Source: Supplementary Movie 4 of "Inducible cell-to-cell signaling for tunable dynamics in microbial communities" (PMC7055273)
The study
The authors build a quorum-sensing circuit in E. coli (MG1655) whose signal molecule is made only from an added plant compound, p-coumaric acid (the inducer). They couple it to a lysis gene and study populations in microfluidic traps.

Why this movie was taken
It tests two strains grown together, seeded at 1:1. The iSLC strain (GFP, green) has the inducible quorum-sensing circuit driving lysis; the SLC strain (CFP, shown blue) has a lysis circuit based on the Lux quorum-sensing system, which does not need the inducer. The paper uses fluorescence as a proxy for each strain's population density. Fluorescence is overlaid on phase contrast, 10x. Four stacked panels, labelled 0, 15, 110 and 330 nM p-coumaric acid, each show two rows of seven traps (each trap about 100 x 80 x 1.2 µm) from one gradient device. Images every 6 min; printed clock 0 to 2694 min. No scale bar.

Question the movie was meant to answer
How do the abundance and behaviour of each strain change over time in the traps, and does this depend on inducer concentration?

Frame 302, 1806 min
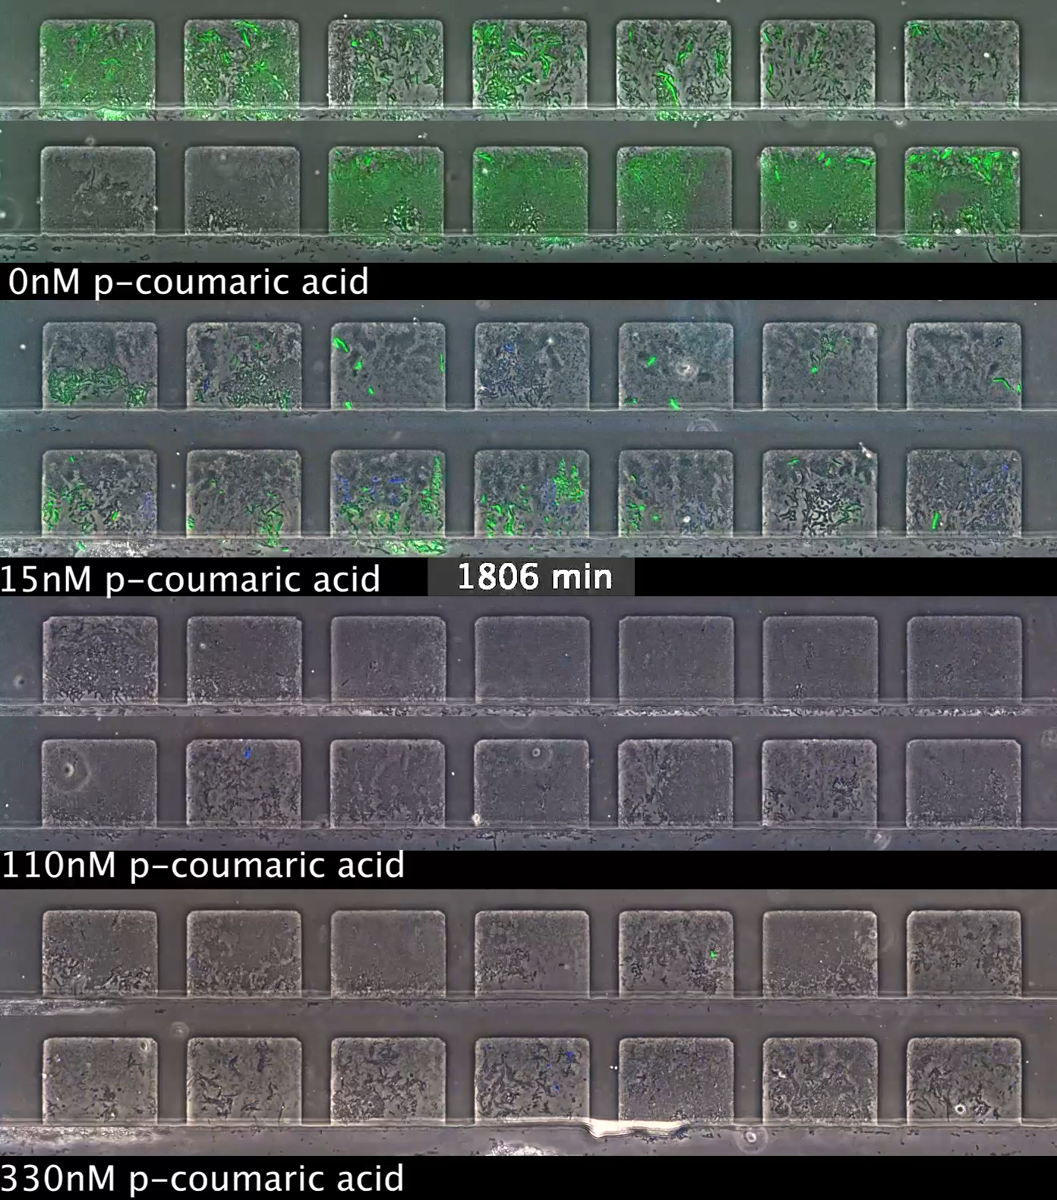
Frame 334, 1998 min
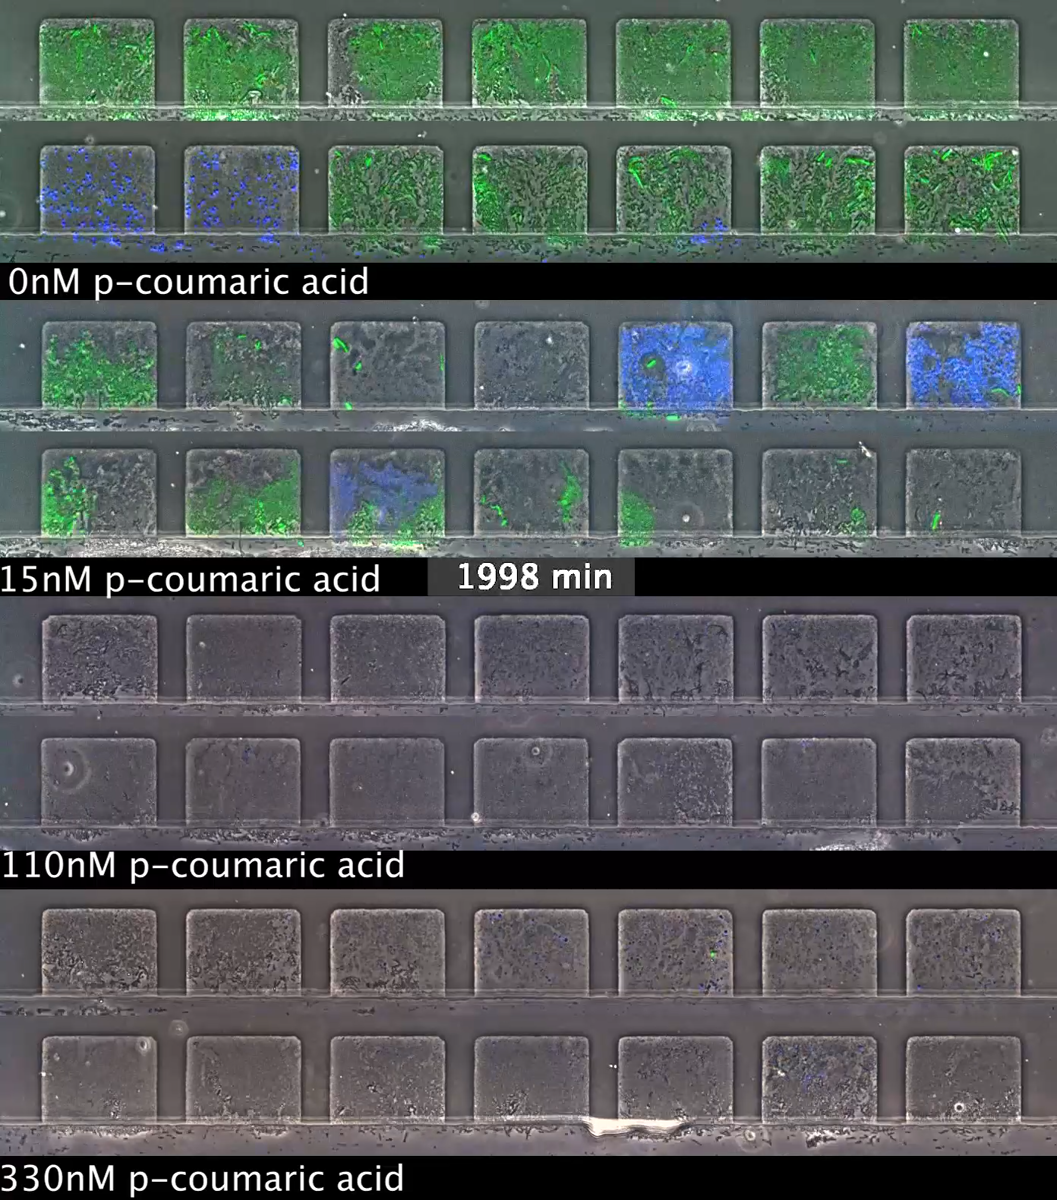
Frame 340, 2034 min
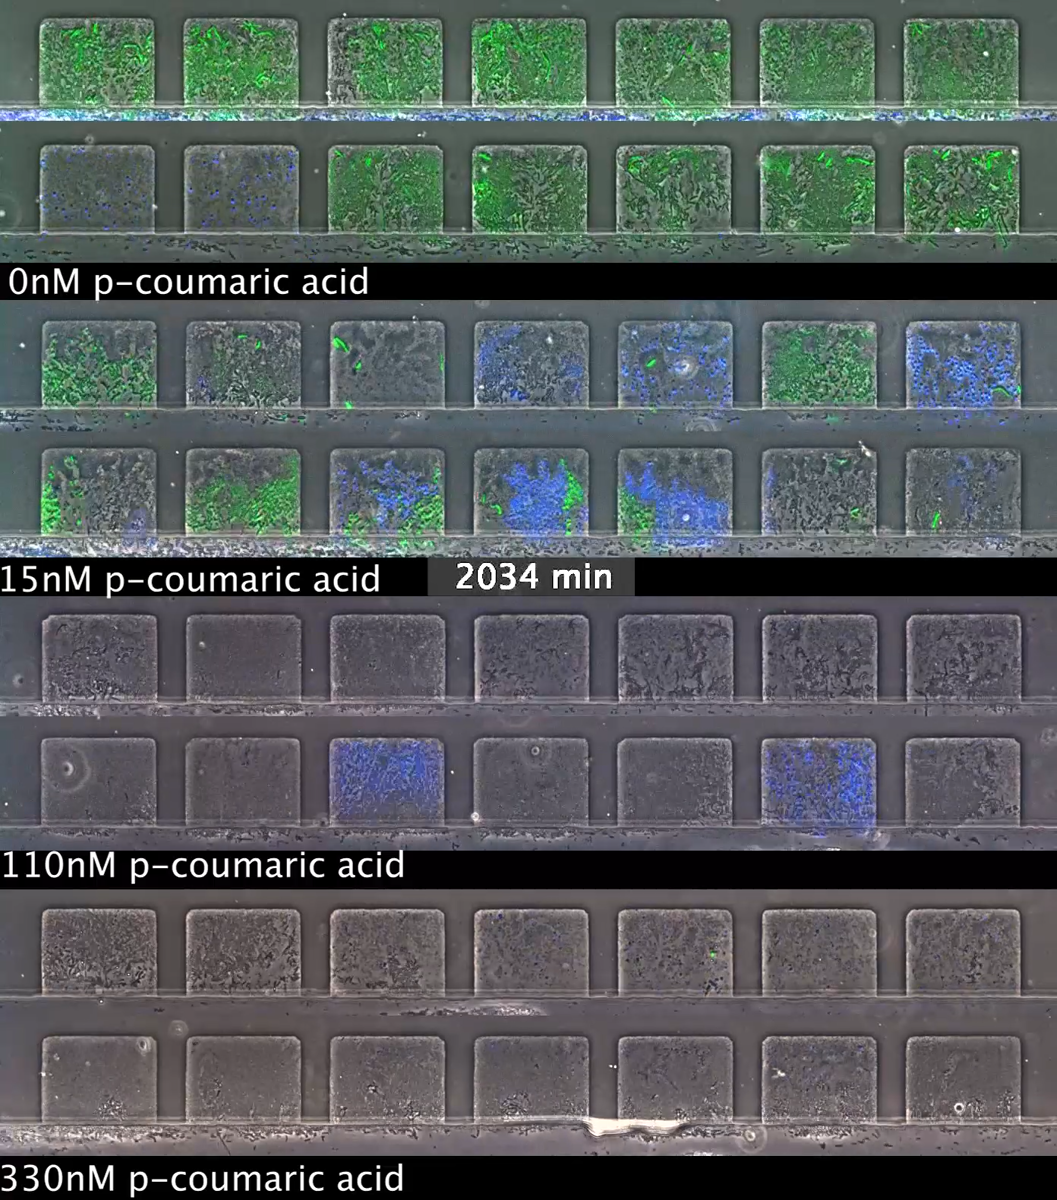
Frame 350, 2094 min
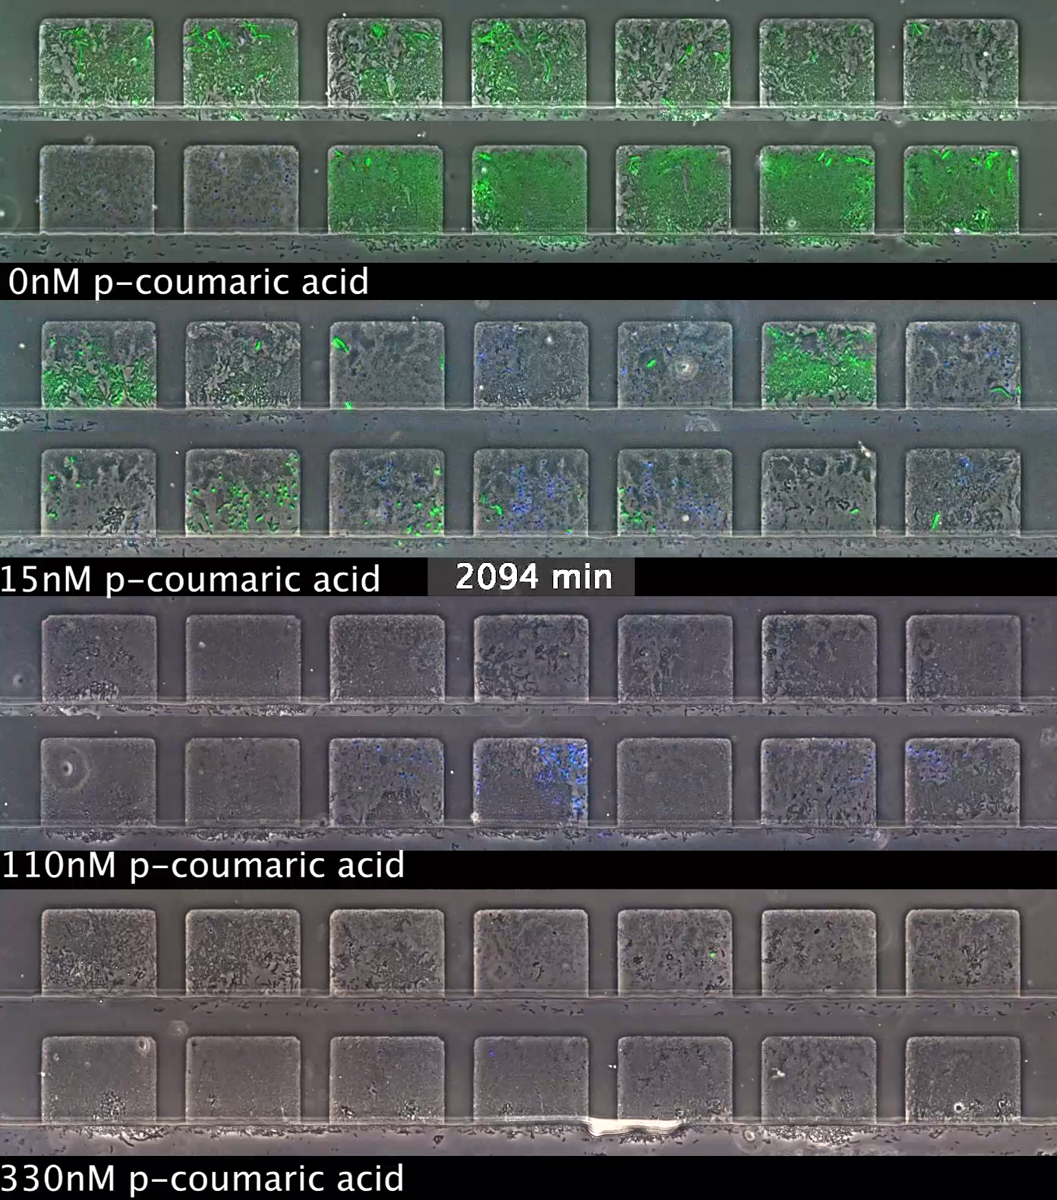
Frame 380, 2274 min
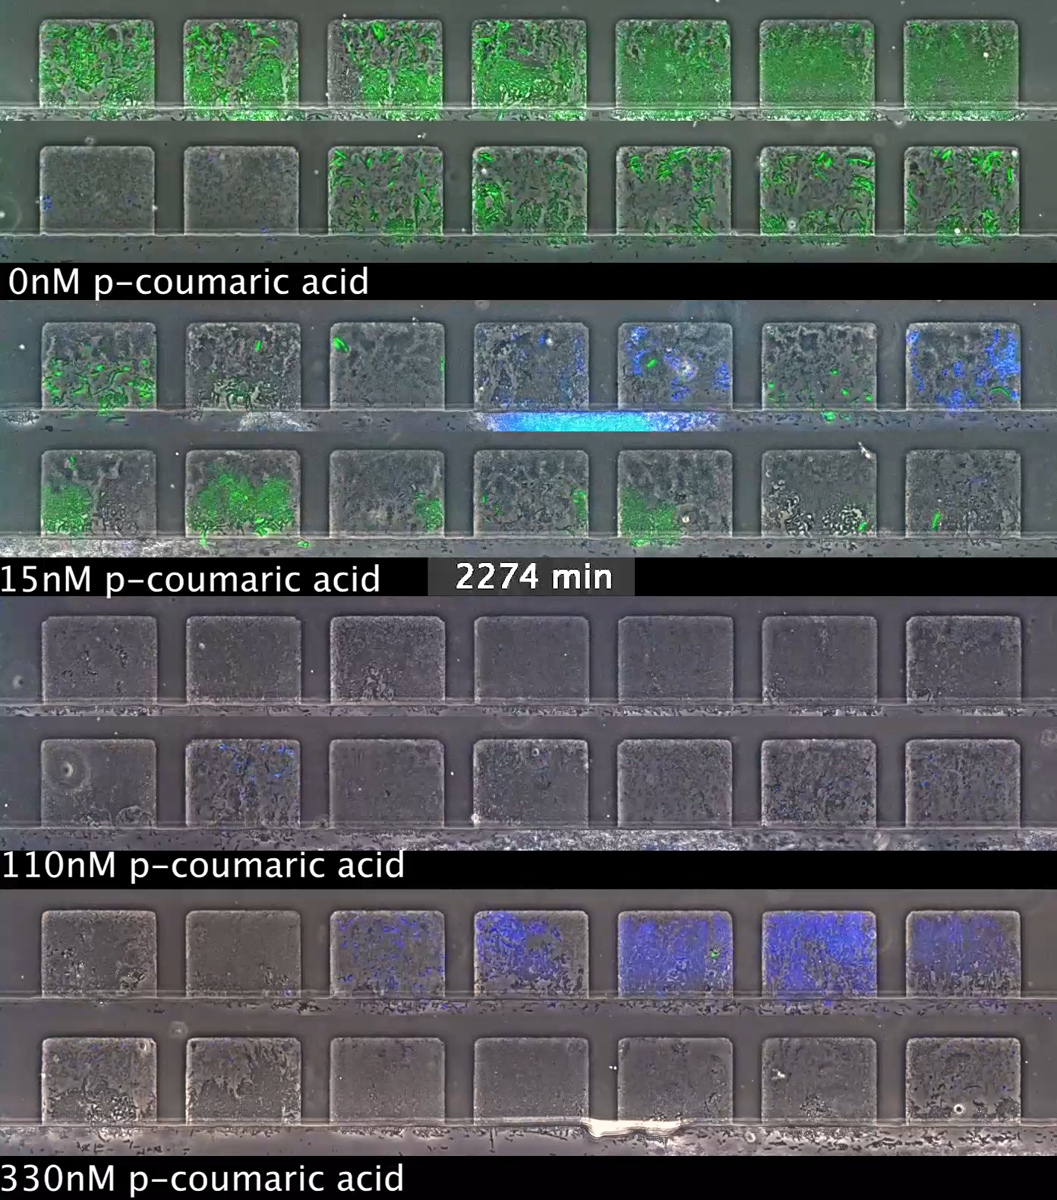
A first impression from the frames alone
Recurrent break-up and repacking of uninduced iSLC, emerging late. GFP-positive iSLC opens into gaps and then repacks around 1512, 1734-1806, 2004-2094, 2250-2340 and 2592-2634 min. The spacing of roughly 220-340 min resembles a lysis cycle although no inducer is supplied. Several openings precede CFP in the adjacent channel, and the largest come only after about a day. Leaky signal synthesis with a slowly sensitised or altered population could produce this. Intermixed SLC that is not visible, or inducer carried over between device lanes, remains possible.

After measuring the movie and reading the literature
Uninduced lysis strain pulses with its neighbour
In one device, bacteria that should stay quiet without their inducer began, after about a day, to burst and regrow together along a row of chambers, mostly close to the times when the partner strain lit up in the channel beside them; why is untested.

The test that would settle this could not be run: iSLC alone at zero inducer beyond 1338 min, with and without its lysis gene. The cause is therefore untested.

What is seen is solid. In the uninduced co-culture, described in the paper as quiescent for iSLC, the upper traps repeatedly brighten, lose GFP and refill from about 1300 min. Six row-wide events involve 38 of 42 trap-events; three lower-row events from about 1986 min involve 15 of 15. One event examined closely shows real thinning and regrowth. The first reader missed the 1296 min event and an early opening near 220 min, so only the recurrence shared along a row is late.

Timing links the cycles to the partner strain, unevenly. In the upper row, 5 of 6 GFP half-falls lie within 18 min of an SLC fluorescence peak in that row's channel (mean 13 min versus 64 by chance, p=0.008). In the lower row all three falls match, but two of five channel flashes have no row-wide collapse, and the unselected test is not significant (p=0.45). Swapped rows do not match (p=0.57, 0.65).

Some results cut against strictly row-by-row locking. Falls in the two rows correlate with each other at a 78 min lag, and three flashes in the 15 nM lower channel coincide within 12 min with upper 0 nM ones, although cross-correlations with other panels are not significant. A wider flow disturbance therefore remains possible. Order is also undecided: gaps begin before visible CFP in 34 of 36 trap-events, but smoothing and the display threshold favour that result, and GFP half-falls fall on both sides of the CFP peak.

My leading reading, at about 35%, is that channel crowding tips a leaky iSLC and SLC together. One of nine events shows it: cells flood the lower channel at about 2166-2184 min and the traps open, almost without CFP. The upper channel shows little texture change, which counts against it. A self-generated leaky cycle and signalling in either direction are not excluded; RpaI products weakly activate LuxR in E. coli.

Much is already known. The paper reports the zero-inducer leak and plots these stripes in Fig. 4b without comment. Leaky pLux lysis circuits can oscillate without quorum genes (PMC2912849). What is left is the timing match to the channel, in one device and nine events. iSLC alone was weakly fluctuating and asynchronous to 1338 min, but my synchrony measure had no positive control in that movie.

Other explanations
1. iSLC's own leaky or sensitised cycle, channel CFP a consequence or coincidence (about 20%). FOR: period near the ~200 min reported at 15 nM; quorum-independent pLux-E cycles known; gaps mostly precede CFP. AGAINST: upper-row match to CFP (p=0.008); lower-row iSLC not synchronous at 1240-1900.
2. Device-wide or lane-to-lane disturbance of flow (about 15%). FOR: rows correlate at 78 min lag (0 of 200 shifts); three 15 nM lower-channel CFP peaks within 12 min of upper 0 nM ones. AGAINST: all 8 CFP series from other panels p>=0.235; rows not simultaneous. Inducer carry-over specifically: untested.
3. iSLC signals to SLC (about 12%). FOR: 34 of 36 texture rises before CFP; RpaI products weakly activate LuxR in E. coli. AGAINST: no inducer; SLC cycles at 110/330 nM where iSLC is almost gone; order biased.
4. SLC signals to iSLC by Lux AHL on RpaR (about 10%). FOR: same-row timing. AGAINST: 2238 collapse with almost no CFP; 2046 and 2514 CFP with no row-wide collapse; order. The paper claims orthogonality, but Supp. Fig. 5 adds pCA to iSLC and does not test AHL.
5. Hidden SLC makes the gaps (about 5%). AGAINST: GFP itself falls and returns.
6. Mutation or selection (about 3% alone): untested; does not explain onset over a whole row.
7. Drift, focus or compression: rejected as cause.

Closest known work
Nearest opened: PMC2912849 (passages): pLux-E lysis circuit in E. coli oscillates without quorum genes or promoter control, probably by plasmid amplification, abolished by glucose. Same: unintended lysis cycles. Differs: batch monoculture. Left as new: the timing match to a partner strain's channel CFP, in one device.
PMC7055273 (source, opened): leak, zero-inducer lysis and the late stripes are there; the channel match and the row-wide synchrony are not stated in what I read.
PMC6478669 (opened, passages): leaky RpaR receiver; p-coumaroyl-HSL and RpaI medium activate LuxR; no lysis dynamics.
PMC6107141 (opened, passages): RpaI weakly induces LuxR; no lysis dynamics.
PMC10628186 (abstract only): crosstalk model.
Two-strain quorum-lysis ecosystem papers did not come up and are unchecked.

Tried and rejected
Lower row vs its channel CFP alone: not significant (p=0.45). Complete independence of rows: rejected, correlated at 78 min lag. Simple device-wide pulse: not supported by cross-correlation, yet three 15 nM CFP peaks coincide; no event test was run there. Movie 1 as a late control: too short. Movie 1 at 15 nM as a synchrony control: failed (r 0.05, -0.03), although its amplitude (8-21%) was seen. Upper-channel clogging: texture too flat. Raw texture peaks: 90-min comb, filtered.

